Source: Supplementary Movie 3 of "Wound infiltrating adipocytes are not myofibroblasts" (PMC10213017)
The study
The authors ask how mature white adipocytes and fibroblasts of mouse skin respond to injury, using genetic lineage tracing, live imaging, transcriptomics and wounds in mice. Here they use whole-skin explants: 2 mm punches of newborn (postnatal day 0-1) back skin, cut to below the panniculus carnosus muscle and kept in culture as a model of wounding and scarring.

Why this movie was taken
It is one of a series of live recordings of explants at successive days of culture; this one is day 2. The mouse is AdipoqCre;R26mTmG: cells of the adiponectin (adipocyte) lineage carry membrane GFP (green), and cells without Cre recombination carry membrane tdTomato (red). Single panel, 3D multiphoton data rendered in Imaris, at 37 °C and 5% CO2. The printed clock runs from 0:00:00 to 15:45:00 (read as h:min:s) over 64 frames, so about 15 min per frame. Scale bar 30 µm; the units of the numbered grid are not stated.

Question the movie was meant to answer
What do adipocyte-lineage cells do in the explant during these hours, in shape and in position?

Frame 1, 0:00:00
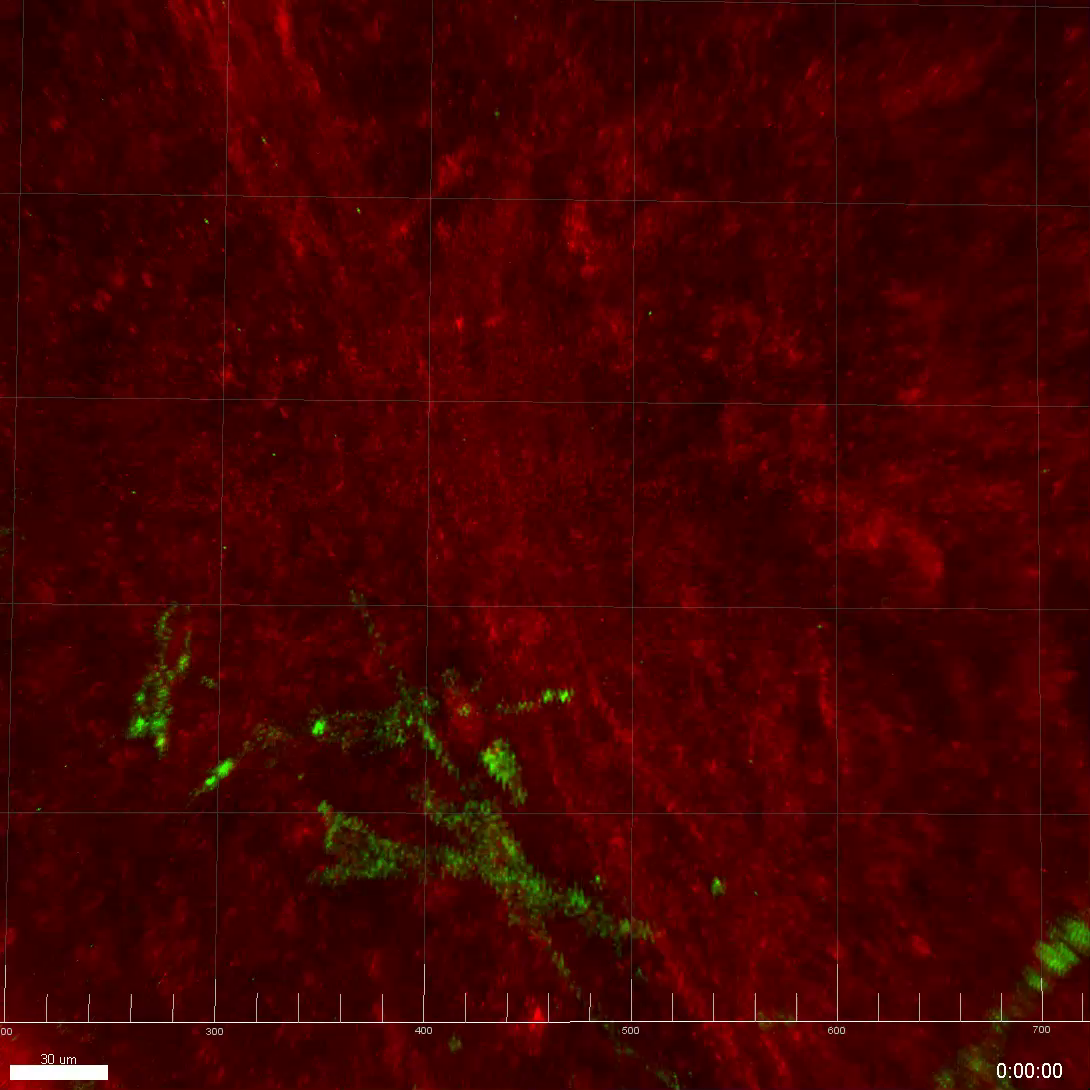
The explant is wounded newborn skin kept alive in culture: a dermis of fibroblasts, vessels and immune cells, with the young dermal white fat layer and the panniculus muscle beneath. Mature white adipocytes normally sit still as rounded cells, their membrane stretched around a large lipid droplet, storing and releasing fatty acids and secreting adipokines. The experiment asks whether injury changes that shape and position. Cre recombination is permanent, so membrane GFP marks a cell's adiponectin-expressing history even if it no longer expresses adiponectin or holds lipid; membrane tdTomato marks the surrounding unrecombined cells.

On day 2, most adipocyte-lineage cells here already look unlike resting fat cells. They are sparse and irregular: one or more branched cells, probably touching or overlapping, form an array roughly 100 µm long, a neighbour extends two thin arms from a compact body, and others are slender spindles. One compact oval body about 15 µm across sits beside the array, against a tdTomato-positive cell, but it shows no clear droplet outline. The tdTomato-positive tissue is dense, with streaks suggesting aligned cells or fibres. Such shapes suggest cells that can probe and pull on matrix, but one frame cannot show movement. They may be adipocytes that lost their lipid after wounding, or immature lineage cells that had not yet filled: in mouse back skin many lower-dermal cells still lack lipid a few hours after birth, and large single droplets appear over the next day or two (PMC3608551).

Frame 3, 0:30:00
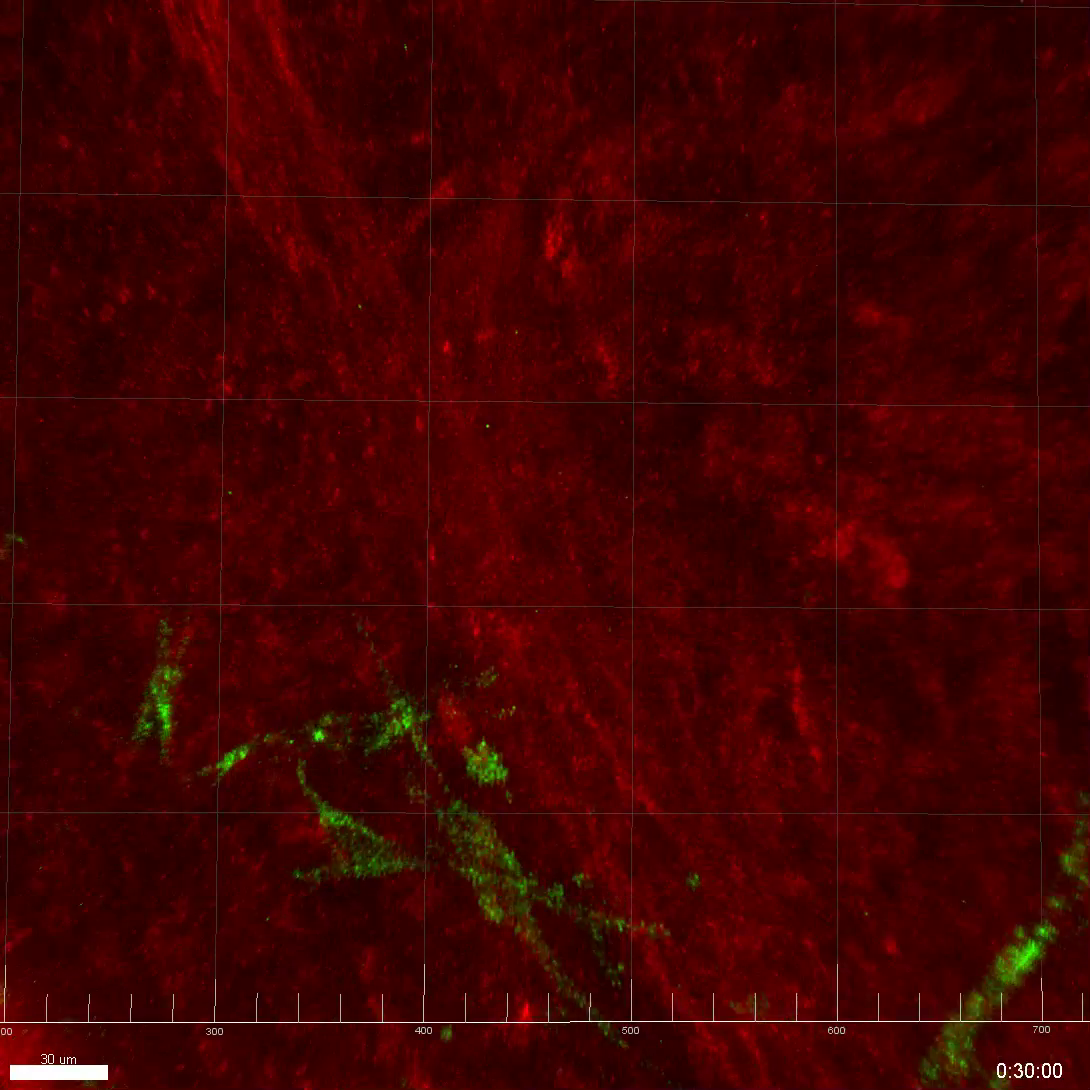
The adipocyte-lineage cells are already remodelling their protrusions, while the tissue around them also deforms. The triangular cell grows a thin new process within the second 15 minutes, and its bridge to the large branched body thins to a gap. This suggests that the array noted earlier contains separate cells touching or overlapping, although a weak strand could remain unseen. The slender arm beside the compact cell withdraws or dims over both steps, shifting further than nearby tissue. Such rapid extension and withdrawal probably reflects actin assembly, adhesion turnover and myosin pulling.

No cell body clearly migrates on its own. The large elongated cell at the far edge shifts roughly 8–10 µm inward, but neighbouring tdTomato-positive structures travel 7–8 µm with it. Landmarks across the whole field draw together evenly, by about 4% along one axis and 3% along the other, while tissue on the far side of the array stays nearly still. An even shrinkage rules out simple sideways drift and makes one local pulling cell an unlikely source. It fits tissue-wide contraction or recoil of the cut skin, though the explant sinking away from the viewpoint of this 3D rendering would look similar.

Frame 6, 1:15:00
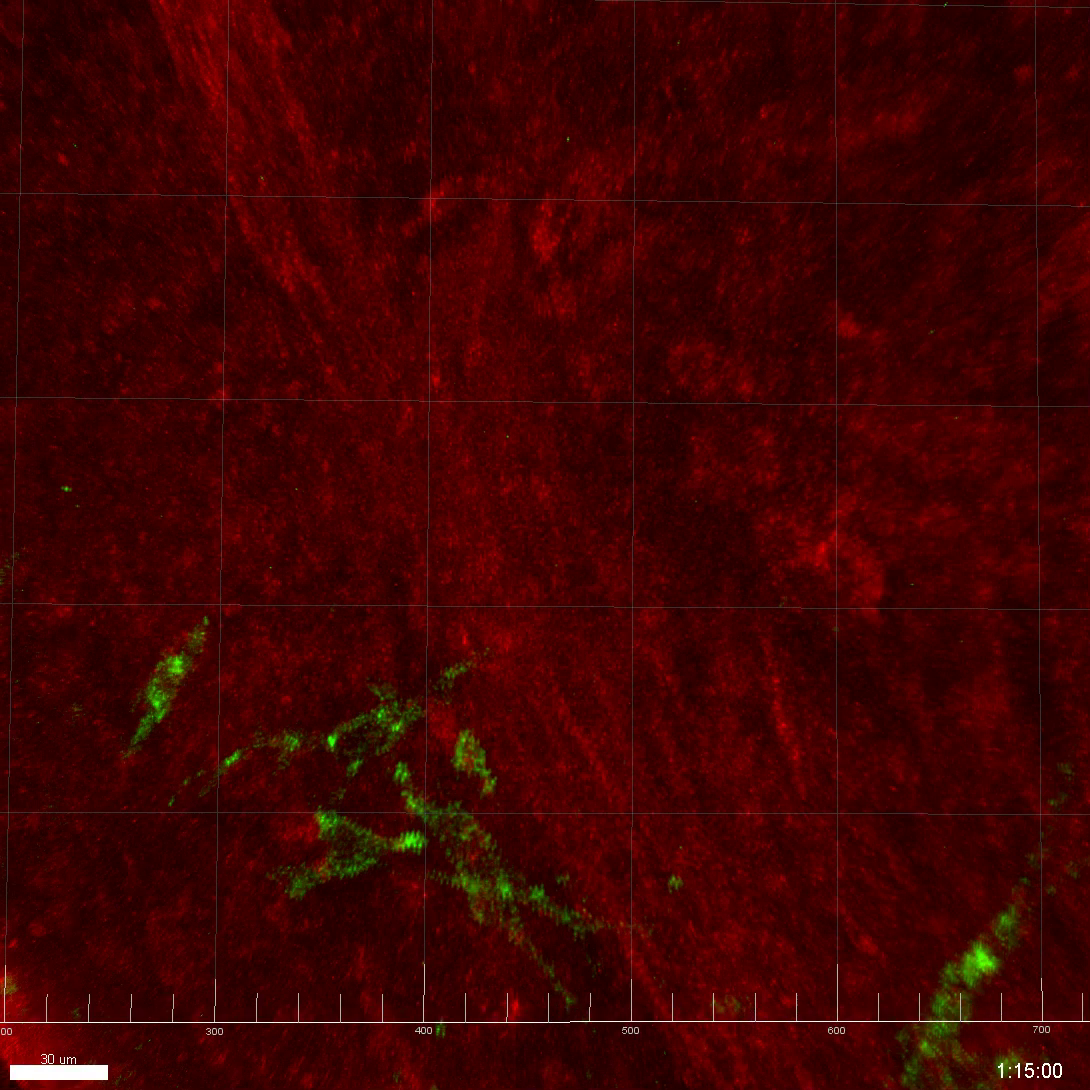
The adipocyte-lineage cells keep reshaping around bodies that mostly stay in place, so shape change still outpaces migration. The forked spindle on the still side of the array loses its fork and becomes a single, more oblique spindle tapered at both ends. The triangular cell keeps its slender upward process until 1:00 and has lost most of it by 1:15, when its side facing the large branched cell carries a bright, blunt tip almost touching that neighbour. This may be a renewed contact or just crowded membrane. The two-armed cell loses a fine upward process while its long arm reaches further out, and the branched cell's far tips shorten or fade. Actin-driven probing with myosin-driven retraction would explain this, though tips leaving the imaged depth could mimic some losses.

Inward deformation also continues: the far-edge cell moves about 13 µm, tdTomato-positive structures midway about 7 µm, and tissue beyond the array scarcely moves. The edge cell is therefore probably carried at least partly by its tissue.

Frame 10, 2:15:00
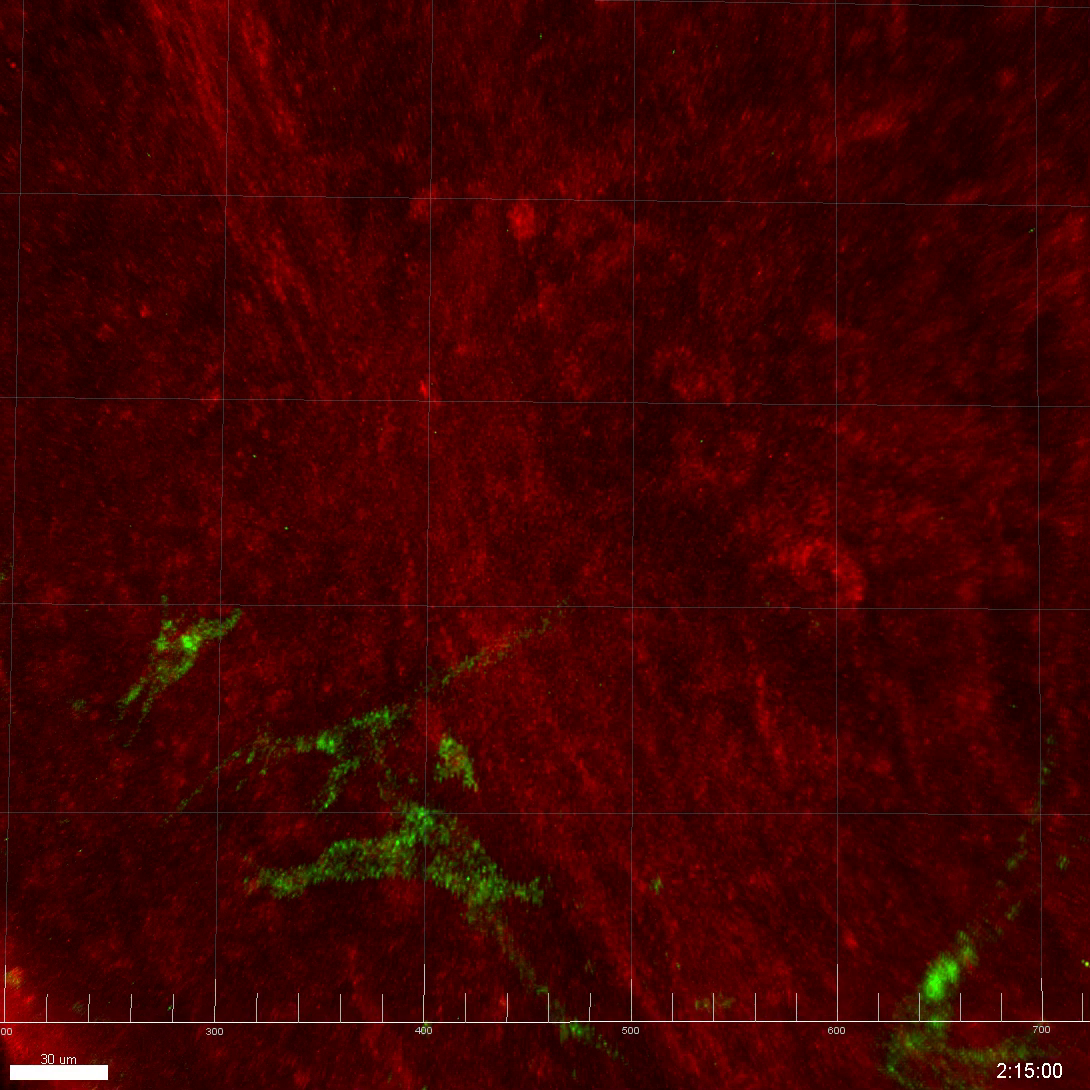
The adipocyte-lineage cells now redistribute their reach, and some bodies begin to shift. By 1:45 the triangular cell has closed its gap with the branched cell, then flattens into a band continuous with it. This strengthens the contact suspected earlier, though a shared membrane label cannot distinguish adhesion from overlap or fusion. The branched cell's side arm holds until 1:45, then shortens by roughly 25 µm within 15 minutes, while its lower arm persists and reaches further. An abrupt loss like that suggests adhesion release and myosin-driven recoil, or a tip leaving the imaged depth. The two-armed cell extends its long arm by about 25–30 µm.

The isolated spindle broadens, forks again at its upper end and shifts its body about 14 µm that way, while nearby tissue moves only about 2 µm: a first hint of active translocation. The far-edge cell's brightest part moves about 12 µm inward, trailing a thin process, against roughly 6 µm for nearby tdTomato-positive structures, so passive carriage probably does not explain all its displacement.

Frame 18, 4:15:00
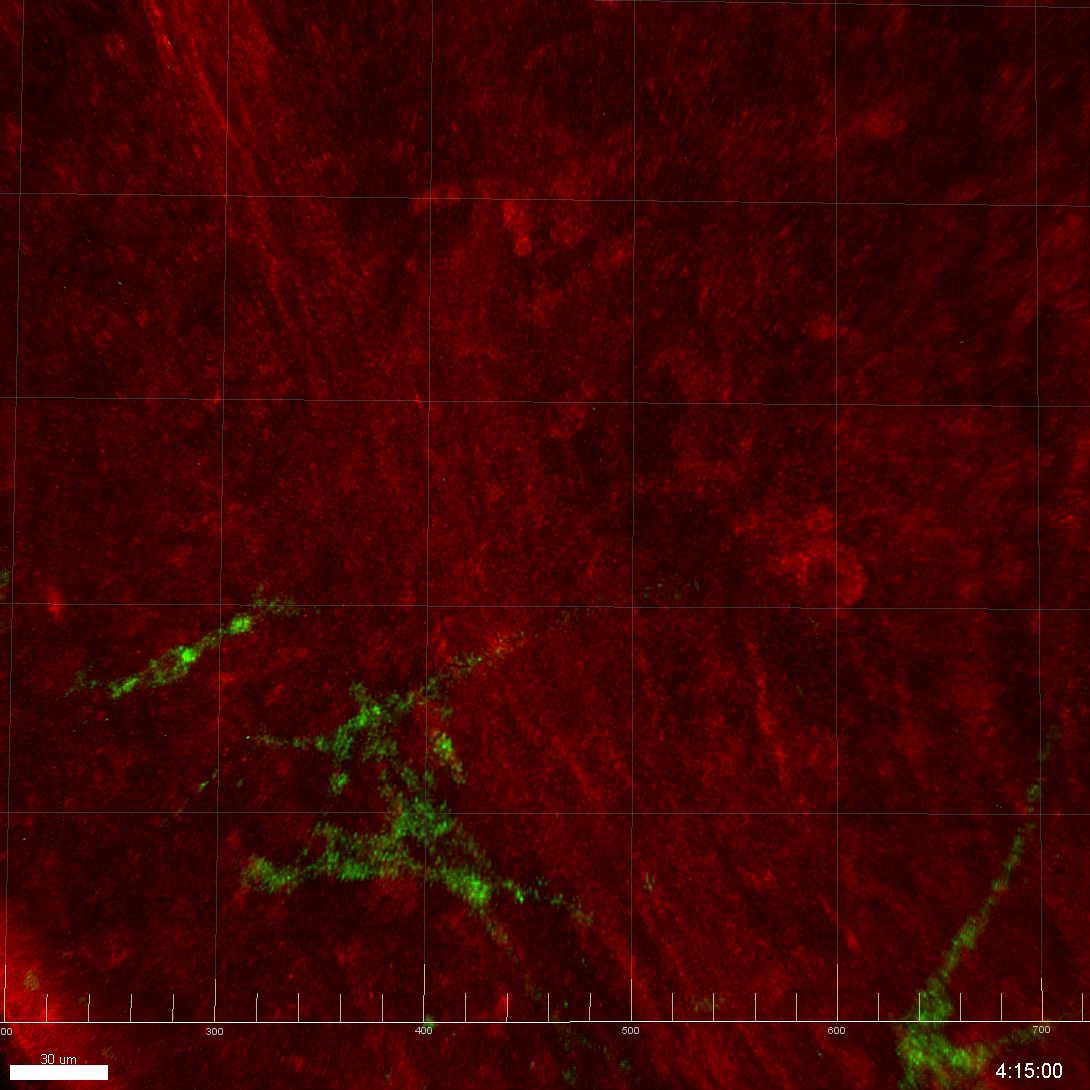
The adipocyte-lineage cells now stretch against a quieter tissue: tdTomato-positive landmarks across the field hold within a few micrometres, so the earlier inward deformation has paused and these changes belong mainly to the cells. The isolated spindle loses its fork by 3:00, then sends its lower end out along a new course from about 3:15, lengthening from roughly 50 to 70 µm. Its brightest region stays within about 5 µm, so the earlier hint of translocation was not sustained; the cell is elongating at both ends, probably by actin-driven protrusion anchored to matrix.

The two-armed cell is the better candidate for movement. Its brightest region shifts about 15 µm toward the long arm while the opposite arm thins to fragments, consistent with rear retraction, and strands now nearly join it to the branched cell. That cell's side arm regrows as its lower arm fades. The compact oval cell beside the array, about half its first footprint at 2:15, dwindles to a small remnant against its tdTomato-positive neighbour. It may be dying, being engulfed or sinking from the imaged depth. The far-edge cell's compact bright region disperses into a denser, straighter process and a basal mass, suggesting body retreat or membrane redistribution.

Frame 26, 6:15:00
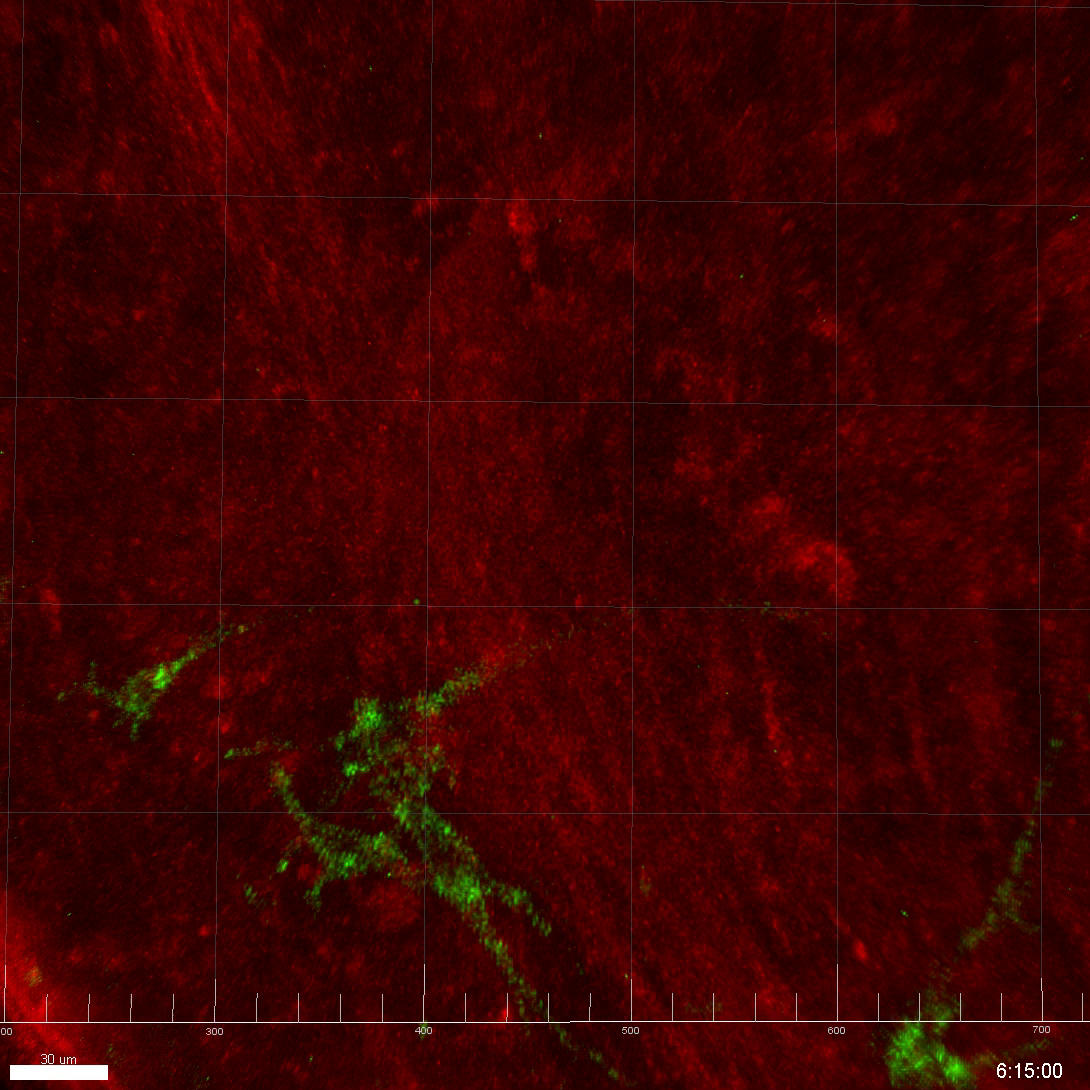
The adipocyte-lineage cells trade one process for another while the tissue moves little: most tdTomato-positive landmarks hold within about 5 µm, so these changes are mainly the cells' own. The small tissue shift has reversed direction, though, with landmarks spreading apart by about 1.4% along both axes, so the earlier inward deformation is beginning to relax. The branched cell rebuilds its faint lower arm from about 5:00 into a sturdy process roughly 70 µm long, and its body lengthens along the same line. This course runs nearly parallel to tdTomato-positive streaks, suggesting contact guidance by the matrix, though the fibres are unlabelled.

The triangular cell withdraws its blunt outer end by about 5:30, then extends a new process at an angle, advancing some 15 µm in the last 15 minutes. Its bridge to the branched cell thins, favouring adhesion or overlap over fusion. The compact oval cell beside the array has all but vanished.

The isolated spindle reverses: after 5:15 its upper end retracts while its body condenses about 10 µm toward the lower end, which forks. The two-armed cell's body stays put and remnants of its rear arm persist, so the suspected migration has stalled.

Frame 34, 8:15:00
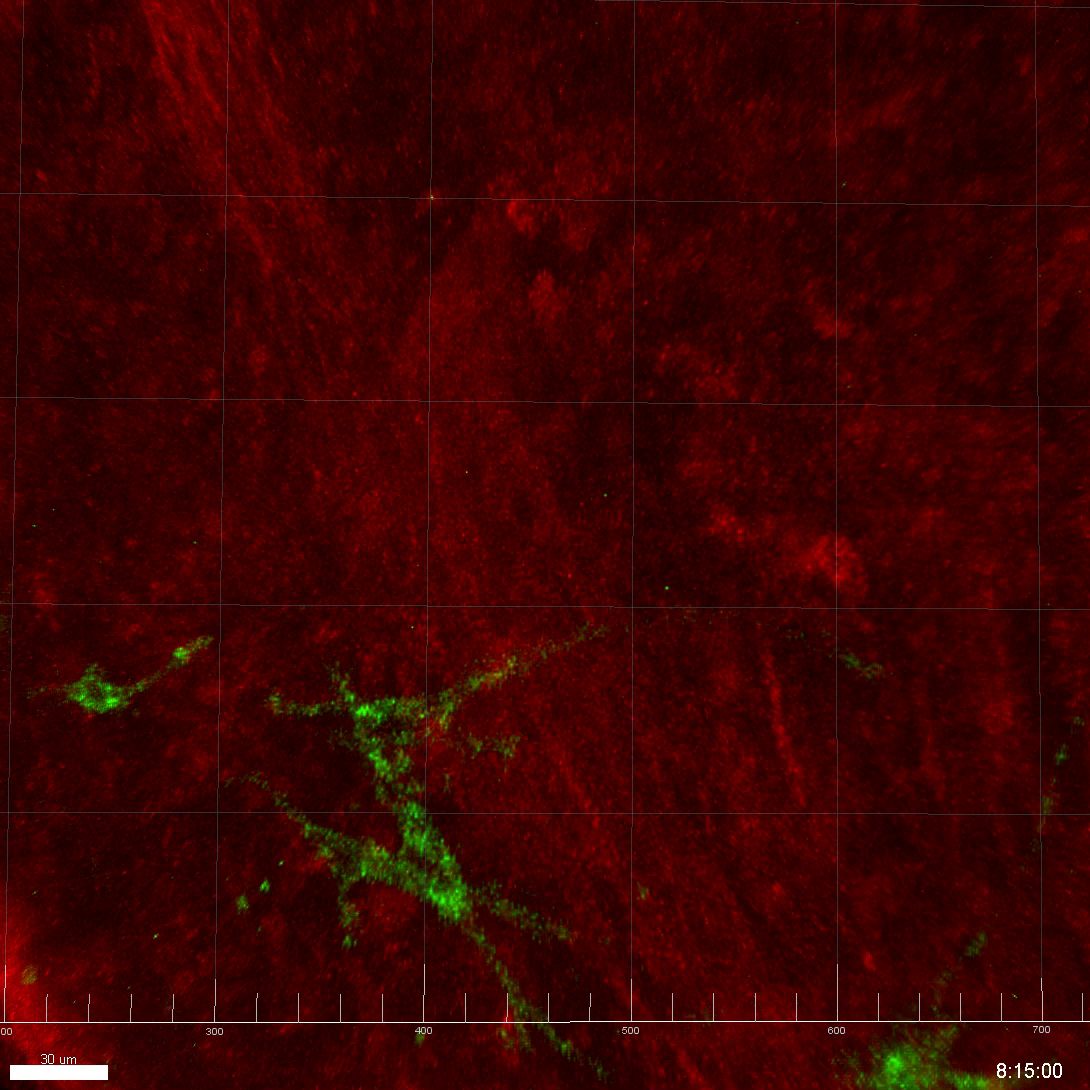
The isolated spindle now gives the clearest sign so far of a body moving. It continues the reversal noted earlier: its main mass shifts roughly 20 µm away from the array by 7:30 and then stays near there, while nearby tdTomato-positive landmarks hold within a few micrometres. Its trailing arm thins, keeps a swollen tip and shortens by about 10 µm, suggesting myosin-driven body advance ahead of a lingering rear adhesion. The body then rounds around a dim centre, perhaps the nucleus or a vacuole; a lipid remnant cannot be identified without a lipid marker.

The two-armed cell instead stays anchored and branches. It grows an upward process by 7:00, then a lateral one from about 7:30 that reaches some 25 µm, while its long arm extends again. Its link to the branched cell consolidates into a continuous column, and the triangular cell's thinned bridge broadens again, so these contacts appear reversible. The branched cell keeps its lower arm. The far-edge cell's long process breaks into fragments, through retraction or loss from the imaged depth.

